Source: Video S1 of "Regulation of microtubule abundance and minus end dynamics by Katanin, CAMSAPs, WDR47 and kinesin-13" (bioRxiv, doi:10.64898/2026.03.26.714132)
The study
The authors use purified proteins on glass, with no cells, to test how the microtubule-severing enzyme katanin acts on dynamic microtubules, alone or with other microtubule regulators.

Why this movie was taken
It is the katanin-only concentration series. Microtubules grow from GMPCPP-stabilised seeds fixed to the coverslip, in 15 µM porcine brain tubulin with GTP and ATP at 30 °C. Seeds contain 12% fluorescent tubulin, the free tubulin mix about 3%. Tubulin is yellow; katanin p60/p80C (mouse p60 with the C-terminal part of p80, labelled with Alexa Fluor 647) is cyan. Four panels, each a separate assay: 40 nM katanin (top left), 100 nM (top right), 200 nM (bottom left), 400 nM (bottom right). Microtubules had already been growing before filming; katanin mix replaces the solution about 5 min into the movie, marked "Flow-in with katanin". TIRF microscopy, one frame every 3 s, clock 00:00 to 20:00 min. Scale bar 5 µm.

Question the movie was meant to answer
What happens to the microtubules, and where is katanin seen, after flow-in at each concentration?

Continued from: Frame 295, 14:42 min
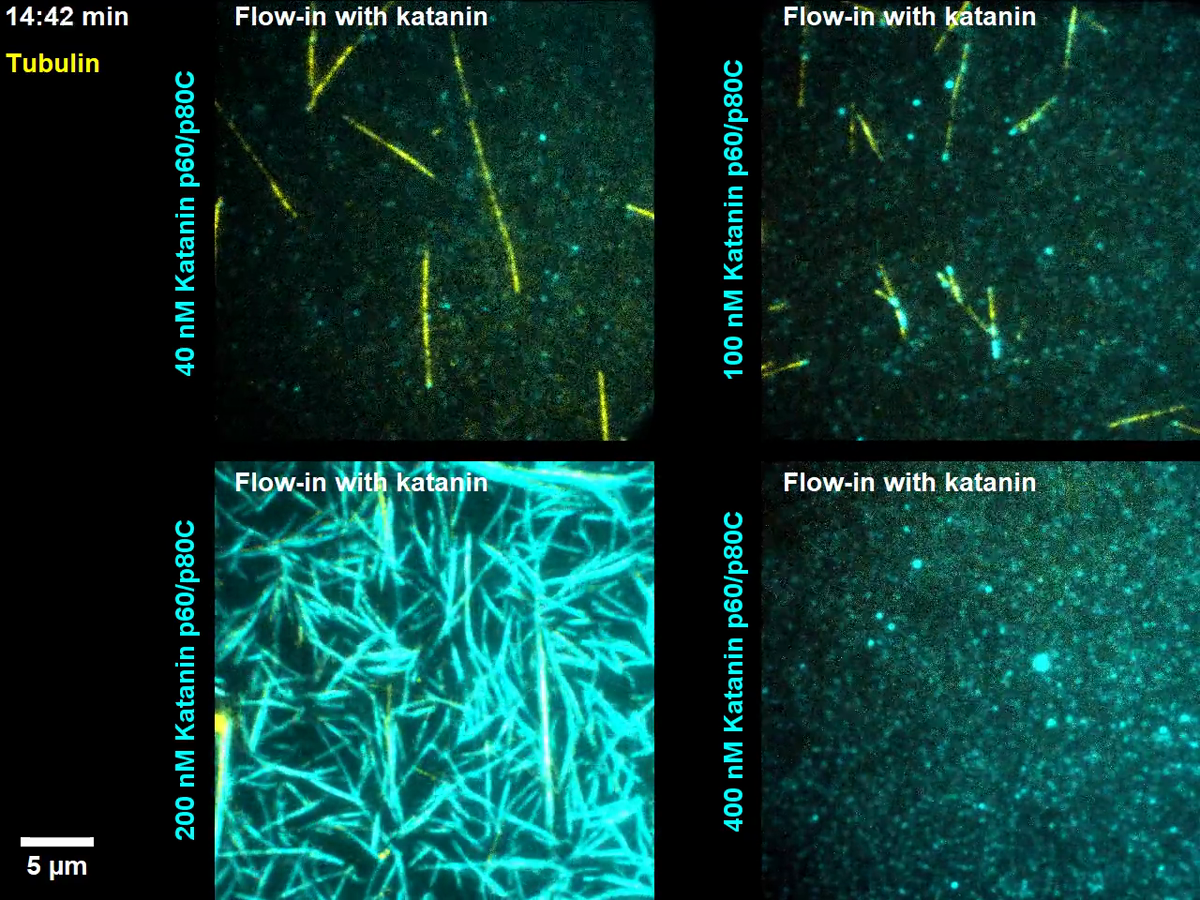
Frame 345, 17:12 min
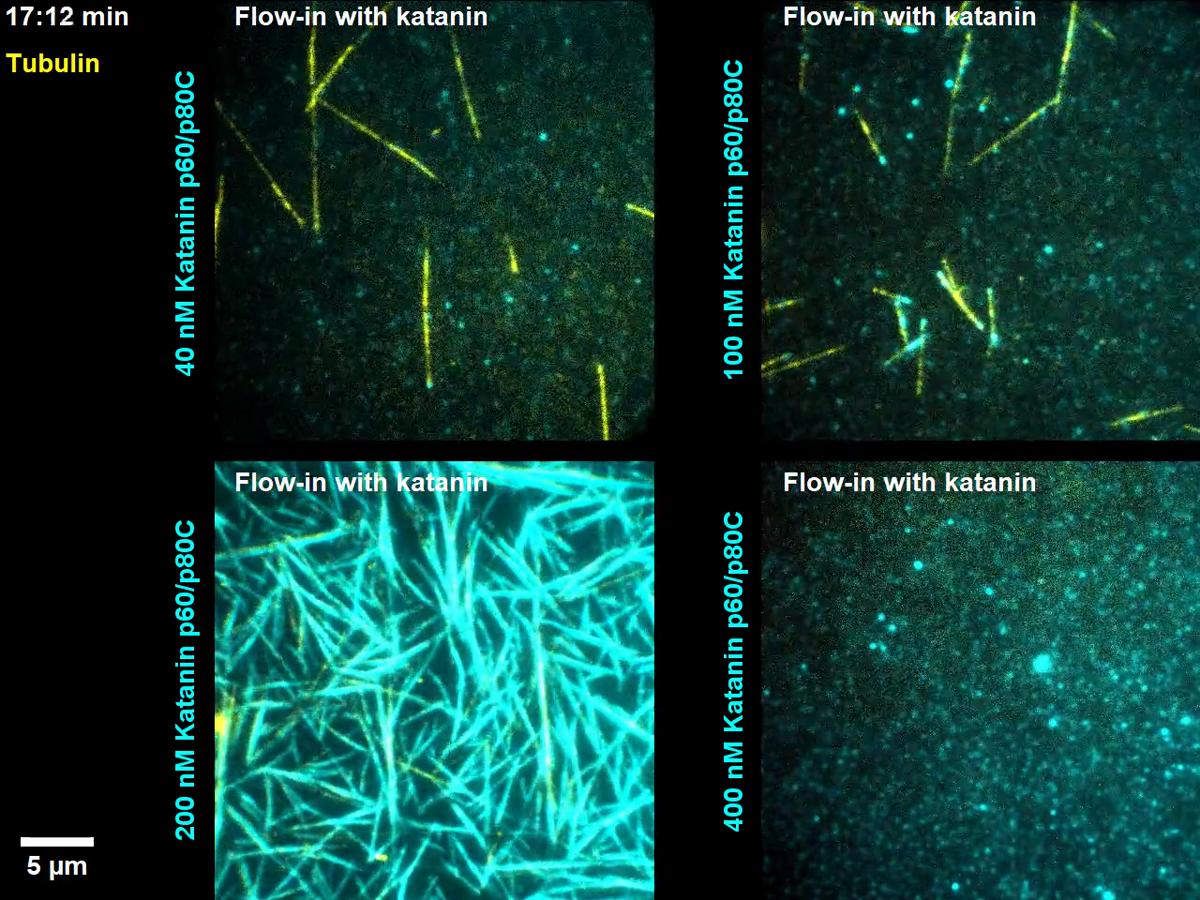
At 200 nM, the katanin-coated polymers gather side by side. Separate rods converge into broom-like bundles, most clearly from 15:57, probably through crosslinking or crowding by katanin. Coverage has levelled off near half the surface, yet tubulin keeps rising under the coats and is now detectable in most of the bright rods; one near the field edge, about 10 µm long, shows it in patches along its length. The network is therefore mainly katanin-coated microtubules rather than katanin alone, and polymer is still being added. The older long bundle remains unbroken.

At 100 nM, katanin decoration does not commit a microtubule to destruction. A short, partly coated polymer adds about 4 µm, meets a lengthening neighbour by about 16:21, and now carries little katanin, so binding is probably reversible there. In the heavily decorated cluster, polymers rearrange into separate pieces and one bears a new extension of roughly 4 µm; cutting followed by regrowth is plausible, but crossing filaments hide the breaks.

At 40 nM, one of the two nearly meeting microtubules collapses by about 9 µm within about 15 s, ending at 16:21 and leaving a sparsely decorated seed, while an 8 µm extension appears elsewhere. Ordinary catastrophe explains the loss. At 400 nM nothing regrows.

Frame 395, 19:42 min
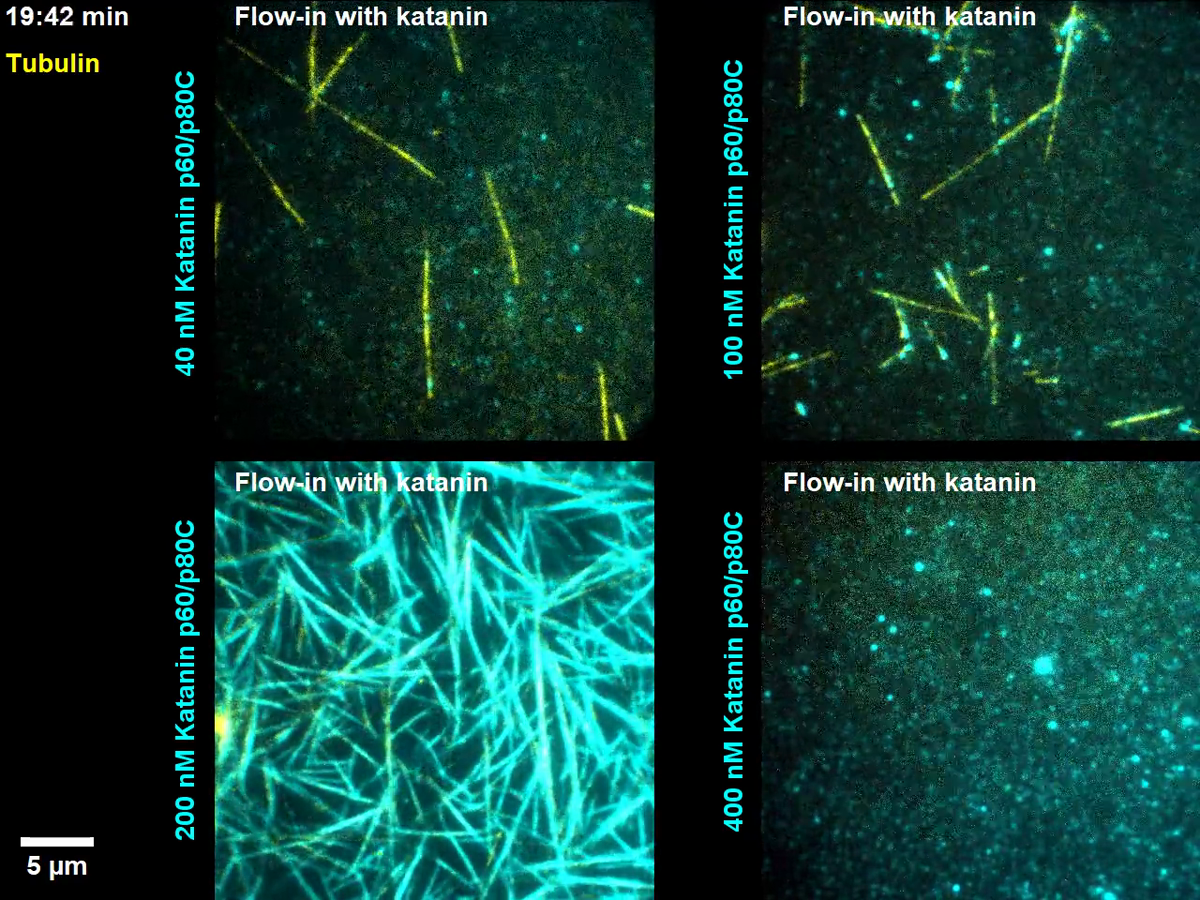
Katanin's effect still differs by concentration as the movie ends. At 200 nM, the coated network now rearranges more than it expands: rods gather into thicker bundles on one side, opening gaps elsewhere. The long bundle remains continuous, but a neighbouring vertical one thins and loses katanin signal, leaving faint tubulin. Its coat is therefore probably not permanent, though rods may simply have moved away.

At 100 nM, damage and growth continue together. The thick katanin-coated polymer in the cluster loses its lower part, leaving a short decorated piece, and another long microtubule is reduced to scattered segments, consistent with severing though catastrophe could contribute. Meanwhile two others lengthen by about 3–4 µm, and katanin gathers where filaments meet near the field edge.

At 40 nM, a microtubule loses about 8 µm by 17:36, while a short one grows by about 5 µm with little katanin on it, as expected for dynamic instability. At 400 nM nothing regrows, leaving only katanin spots.

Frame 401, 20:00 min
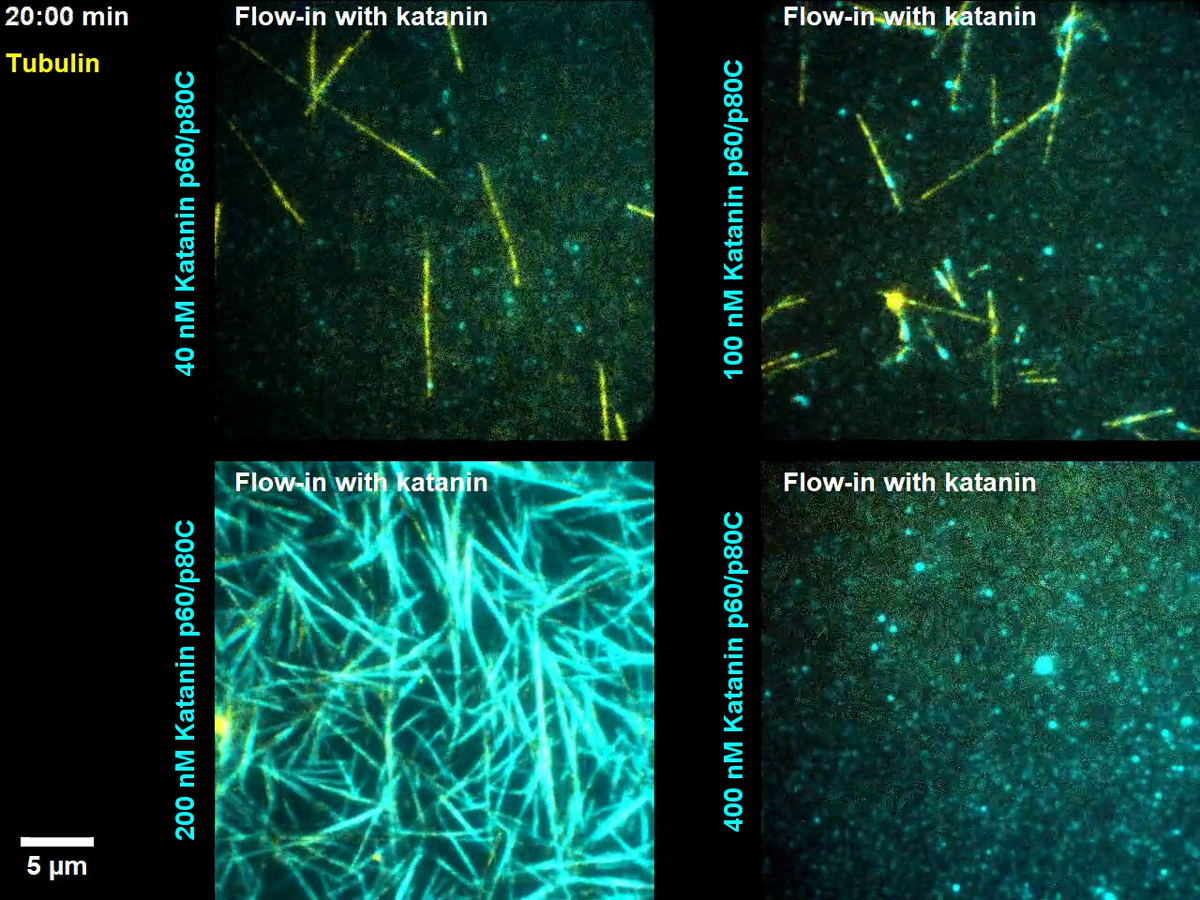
The four assays end in the states they had already reached, because 18 s is too short for much growth at these rates. At 40 nM, one microtubule adds roughly 0.7 µm at its tip, again near 2 µm/min, with almost no katanin on it. At 100 nM, partly decorated polymers and short pieces persist side by side. A bright tubulin clump appears beside the cluster only at the last moment; similar clumps come and go within 3 s, so it is probably a drifting aggregate rather than new assembly. At 200 nM the coated network and its long bundle persist, and at 400 nM only fixed katanin spots remain.

Overall, dynamic instability survives 40 nM katanin, damage and regrowth coexist at 100 nM, and 400 nM removes even the seeds. At 200 nM polymer is amplified instead: most bright rods in the network now show tubulin, so they are katanin-coated microtubules. Cut pieces that regrow before they are consumed would explain this (for spastin, repair makes freshly severed plus ends more stable; PMC13229199), but the cuts themselves were not resolved here, and each dose has one field.

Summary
Microtubules in this assay grow from GMPCPP seeds by adding GTP-tubulin and collapse when the GTP cap is lost. Before flow-in (00:00–05:00), all four assays show this dynamic instability: growth near 2 µm/min, shrinkage of 20–30 µm/min, and seeds that persist. Katanin extracts tubulin from the lattice (known from other work), so the outcome should depend on extraction versus repair and regrowth. At 40 nM, growth and collapse continue to 20:00 with scant katanin. At 100 nM, katanin gathers at microtubule ends and in patches; some tips grow slowly under a katanin cap, one seed erodes from about 2 to 1 µm by 12:12, and others regrow. At 400 nM, katanin coats the microtubules by 05:24, gaps split them by 06:15, seeds are reduced to remnants by 07:30, and nothing regrows. At 200 nM, short rods, several with clear tubulin, land from about 06:03, form a dense mesh by 12:12, and lengthen and bundle by 17:12. Tubulin becomes detectable in most of the bright rods, so this is a network of katanin-coated microtubules.

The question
The movie answers most of this. At 40 nM, microtubules stay dynamic and katanin is mostly scattered background. At 100 nM, katanin sits at ends, in lattice patches and at filament meeting points, with loss and regrowth side by side. At 200 nM, polymer is amplified into a dense katanin-coated network, while the original seeds stay poorly decorated at first and one shrinks away; the study itself describes this dose as abundant severing with strong amplification. At 400 nM, katanin decorates and severs seeds and extensions (05:24–07:30), then remains only as surface spots. Severing is directly visible at 400 nM, hard to separate from catastrophe at 100 nM, and only inferred at 200 nM, where many pieces arrive from outside the imaged plane. Each dose has one field.

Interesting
1. Katanin at 200 nM amplifies polymer, while 400 nM abolishes it. Severed pieces may reseed growth until extraction outpaces assembly; for spastin, repair stabilises freshly severed plus ends (PMC13229199). The paper's Video S2, with CAMSAP3, shows the same order at lower doses (networks at 40 and 100 nM, destruction at 200 nM), so the window is probably not a quirk of one chamber. Test: repeat with finer doses, brighter tubulin, and no-tubulin and no-seed controls.

2. A katanin-coated bundle with a tubulin core stays continuous from 07:54 to 20:00. Bundling may shield microtubules, or free tubulin may compete for katanin and inhibit severing, as reported in other assays (PMC6618852). Persistence is fairly certain, though hidden cuts could be held together by the bundle. Test: compare ATP with ATPase-dead katanin, wash katanin out, vary free tubulin, and use electron microscopy.

3. At 100 nM, katanin rides on growing ends that advance slowly, and one capped microtubule collapses soon after its cap shrinks (13:03–13:42). In cells, overexpressed p60:p80 also decorates growing tips and causes their bending and breakage (PMC5668312). Katanin may slow or destabilise tips before it cuts lattice, yet an eroded seed still regrew to 4–5 µm by 14:42. Tip binding is clear; its effect rests on few cases. Test: use polarity-marked sparse seeds and single-molecule katanin imaging.

